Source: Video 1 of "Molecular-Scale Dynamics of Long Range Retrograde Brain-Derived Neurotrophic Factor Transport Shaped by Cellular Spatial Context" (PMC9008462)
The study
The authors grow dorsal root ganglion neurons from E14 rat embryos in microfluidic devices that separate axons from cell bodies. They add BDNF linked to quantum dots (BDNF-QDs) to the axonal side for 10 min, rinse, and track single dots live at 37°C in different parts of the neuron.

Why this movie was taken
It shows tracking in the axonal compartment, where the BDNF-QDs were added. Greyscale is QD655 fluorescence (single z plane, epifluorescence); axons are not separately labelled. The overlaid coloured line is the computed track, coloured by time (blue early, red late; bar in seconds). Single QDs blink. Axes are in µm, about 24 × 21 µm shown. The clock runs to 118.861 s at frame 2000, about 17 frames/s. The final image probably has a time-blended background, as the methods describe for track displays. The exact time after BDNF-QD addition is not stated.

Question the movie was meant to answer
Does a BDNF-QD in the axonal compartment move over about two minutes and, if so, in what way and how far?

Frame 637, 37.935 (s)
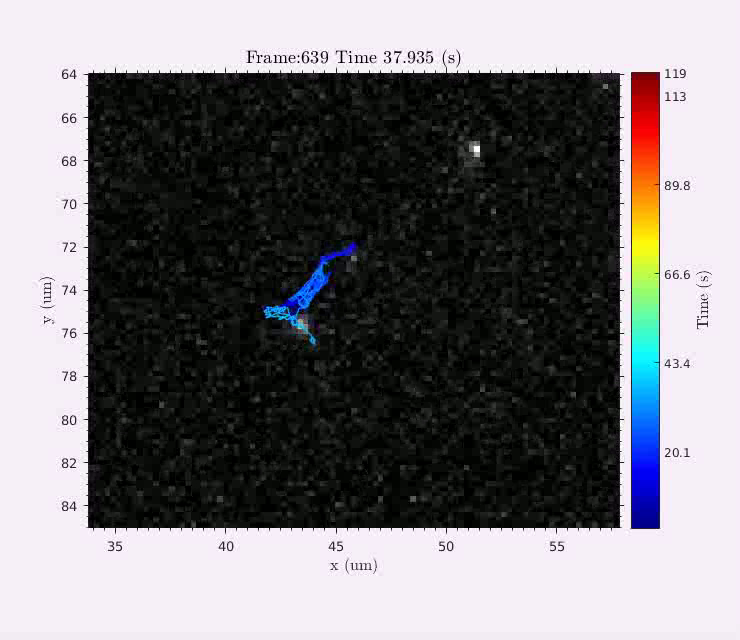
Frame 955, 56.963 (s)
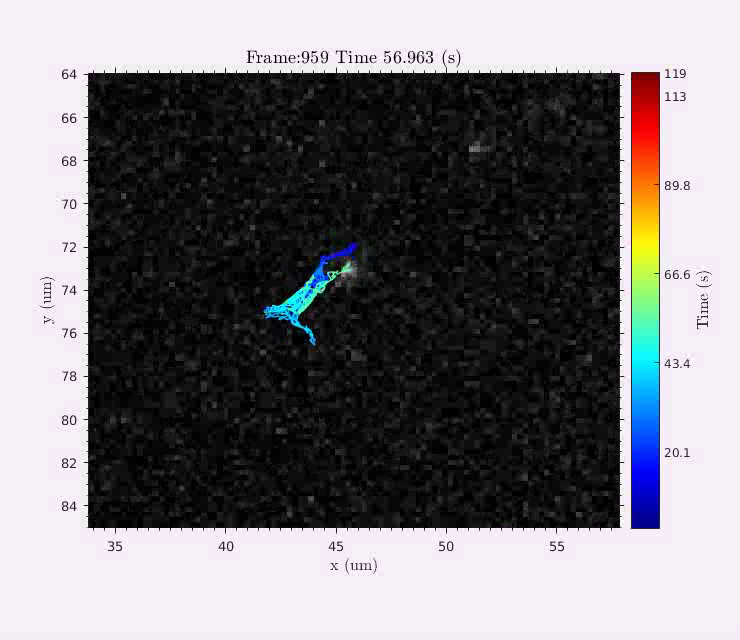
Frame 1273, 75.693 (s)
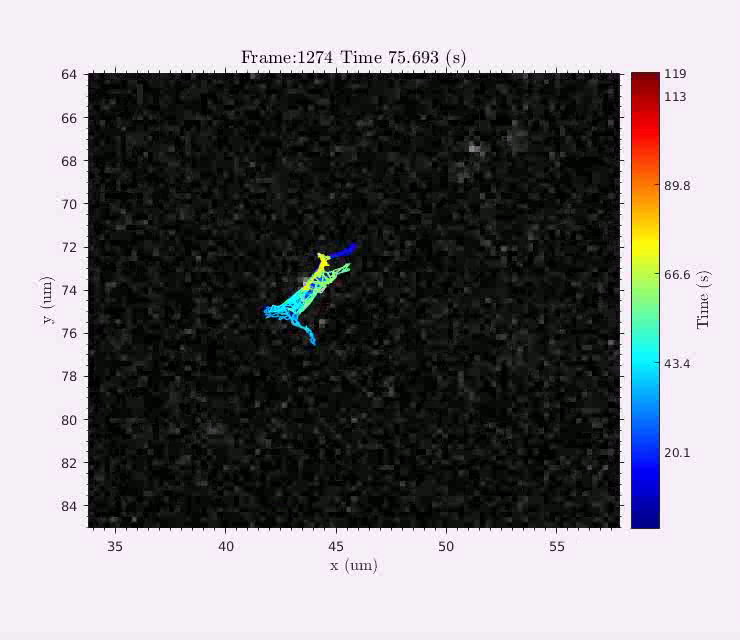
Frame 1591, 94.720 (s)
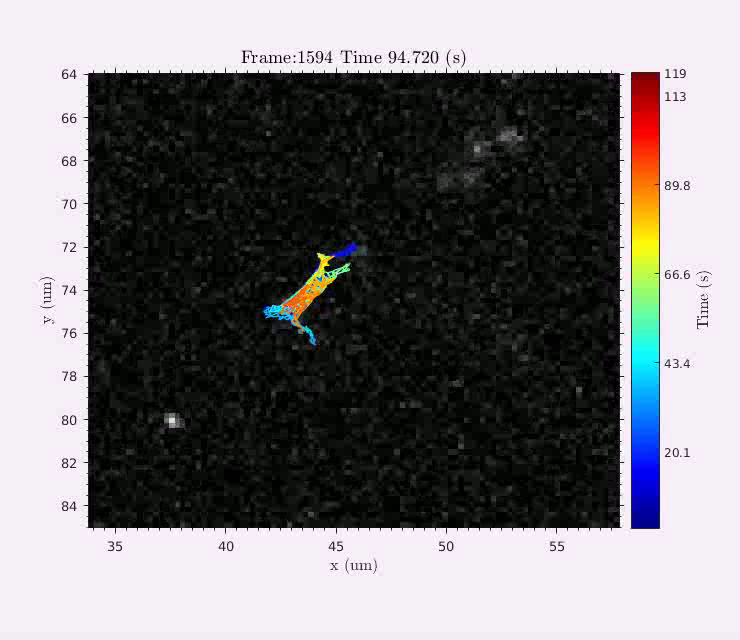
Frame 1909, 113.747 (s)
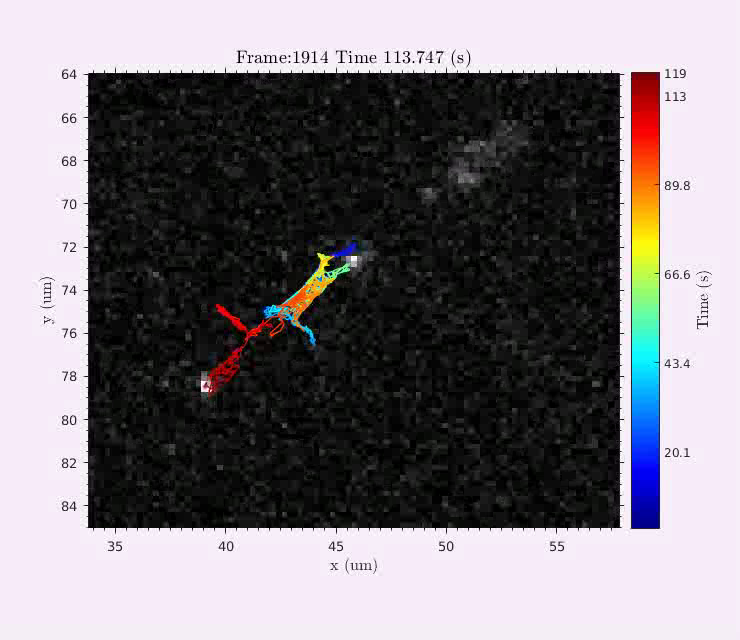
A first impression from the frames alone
Abrupt reversible hold of wandering BDNF at one spot, with earlier and later visits to about the same place. The frames show the cargo wandering until about 64 s, staying within about half a micrometre in x until about 74 s, then resuming abruptly. The dot is clearly visible on the spot at 68 and 73 s. Diffusion at the rate measured from this track would typically carry it about 2 µm in that time. The rotated time plots also show a plateau at a similar transverse position at about 14–20 s, and the cargo returns briefly near 80 s. The return makes a fixed trapping site more likely than a random stop. Sharp on and off suggests binding rather than gradual slowing. A contact-site adhesion, membrane domain, cytoskeletal tether or stalled endocytic pit could do this; if it was a pit, release without a run would be an aborted capture. The cause is inference.

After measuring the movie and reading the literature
Wandering BDNF dot pauses ten seconds, then resumes
One growth-factor particle wandering along a nerve fibre nearly stopped for about ten seconds beside a crossing fibre and then wandered on, but its other passes over that place were brief and no more frequent than chance.

What cannot be tested comes first. There is one hold, in one track, in the only axonal-compartment movie. Nothing here marks the membrane, clathrin or actin, so cause and location are open, and Videos 2 and 3 contain no back-and-forth cargo to compare.

The hold itself is real. A single BDNF-QD wandering at about 0.2 µm²/s nearly stops from about 64 to 74 s. In its quietest seven seconds the squared step is 0.0046 µm², while no seven-second window outside the hold falls below 0.052. The dot is lit in 33 of 34 sampled hold frames, is absent from the site in 16 of 16 just afterwards, and a separate fit to the raw dot agrees with the track to 0.05 µm. That rules out a tracker bridging a dark gap. A swap with another blinking dot is unlikely because approach and departure can be followed, but at my sampling it is not fully excluded. None of 9,000 simulated diffusers, at half to one and a half times the measured rate, showed so small a step. A coarser first test, on spread alone, was less decisive at the lowest rate.

Several parts of the first reading went the other way. The onset is graded over several seconds; only the release is abrupt. The dot creeps about half a micrometre. The plateau reported at 14-20 s is a moving excursion. Most importantly, the five other visits lasted 0.75 s or less, and diffusion alone would give about 23. The returns therefore give no support for a fixed trap.

One clue favours a local cause. In Supplementary Figure 1 the hold lies beside a stained neurite that crosses this axon, and another dot sat about 1.5 µm away late in the movie. But a further dot was stationary far from that crossing, and one crossing is not a pattern.

Figure 4 counts 26 stationary and 245 back-and-forth dots of 271 in this compartment, one class per dot. The text describes resumption after stationarity only for microchannel dots moving on by active transport. The movie's time plot draws the hold, but no text or figure I read mentions it. The nearest earlier report, from the same group, describes reversible immobile BDNF phases lasting seconds to minutes, mainly in cell bodies. What remains new is a single switch inside an exploratory track on a distal axon: a small new case of a known behaviour.

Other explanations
(1) Fixed trapping site, such as contact with the crossing neurite (about 20%). For: Supplementary Figure 1 puts the hold within roughly half a micrometre of a WGA-stained crossing neurite (by-eye registration on branch points); another dot sat about 1.5 µm away from about 98 s. Against: 5 other visits did not stick, and they are fewer than diffusion alone gives (median 23); the dot at (51.35, 67.5) is stationary far from this crossing, so stops are not special to it. 
(2) Chance slow stretch of uniform diffusion (under 2%): 0 of 9,000 runs match the step size. The coarser spread test alone allowed p about 0.1 at D 0.1, half the measured D. 
(3) Tracker bridging a dark gap (under 2%): 33 of 34 sampled hold frames are lit. 
(4) Identity swap with another blinking QD (about 8%): dots blink and tracks are linked by algorithm, and an intermittent signal exists 1.5 µm away. Against: approach and departure can be followed and the site is dark afterwards. Not fully excluded at 5-frame sampling. 
(5) Short protrusion or motion along z seen as standing still (about 15%): the legend says this dot explores side branches. Against: it stays in focus and moves visibly along the clear branches. 
(6) Stalled or aborted endocytic pit: untested. 1, 5 and 6 are possible causes of a real stop, so the figures overlap.

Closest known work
Nearest: PMC3986401 (opened, passages), same group. QD-BDNF shows exploratory diffusion mixed with linear transport in neuronal processes, and immobile phases of seconds to minutes followed by movement, mainly in the cell body. Same: reversible immobile BDNF. Left as new: the switch inside an exploratory track on a distal sensory axon, with return to diffusion rather than to transport. 
PMC9008462 (source, opened): both states known in this compartment; the switch is not described. 
PMC5691105 (opened, passages): repeated temporary arrest of diffusing membrane proteins (prion protein, Thy1), a few seconds at most per the abstract. Same: mobile-arrested-mobile. Differs: other molecules, shorter arrests. 
PMC4735336, PMC2714859, PMC6514008: search results only, not opened.

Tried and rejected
Spot-finding without masking the overlay was contaminated by the drawn line; replaced by a fixed mask and a masked spot fit. The mask test falls to background on departure and recovers on return, so it can see both outcomes. Rejected: interpolation over darkness; the 14-20 s plateau; sharp onset; excess returns. The first simulation tested spread only and was followed by a step-size and revisit test with matched blur. Its strip size is my estimate, and digitised steps understate the full 17 frames/s data. Registration to Supplementary Figure 1 was by eye; its drawn box is offset from the movie field by about 2-3 µm, so branches and the bright dot were used instead.

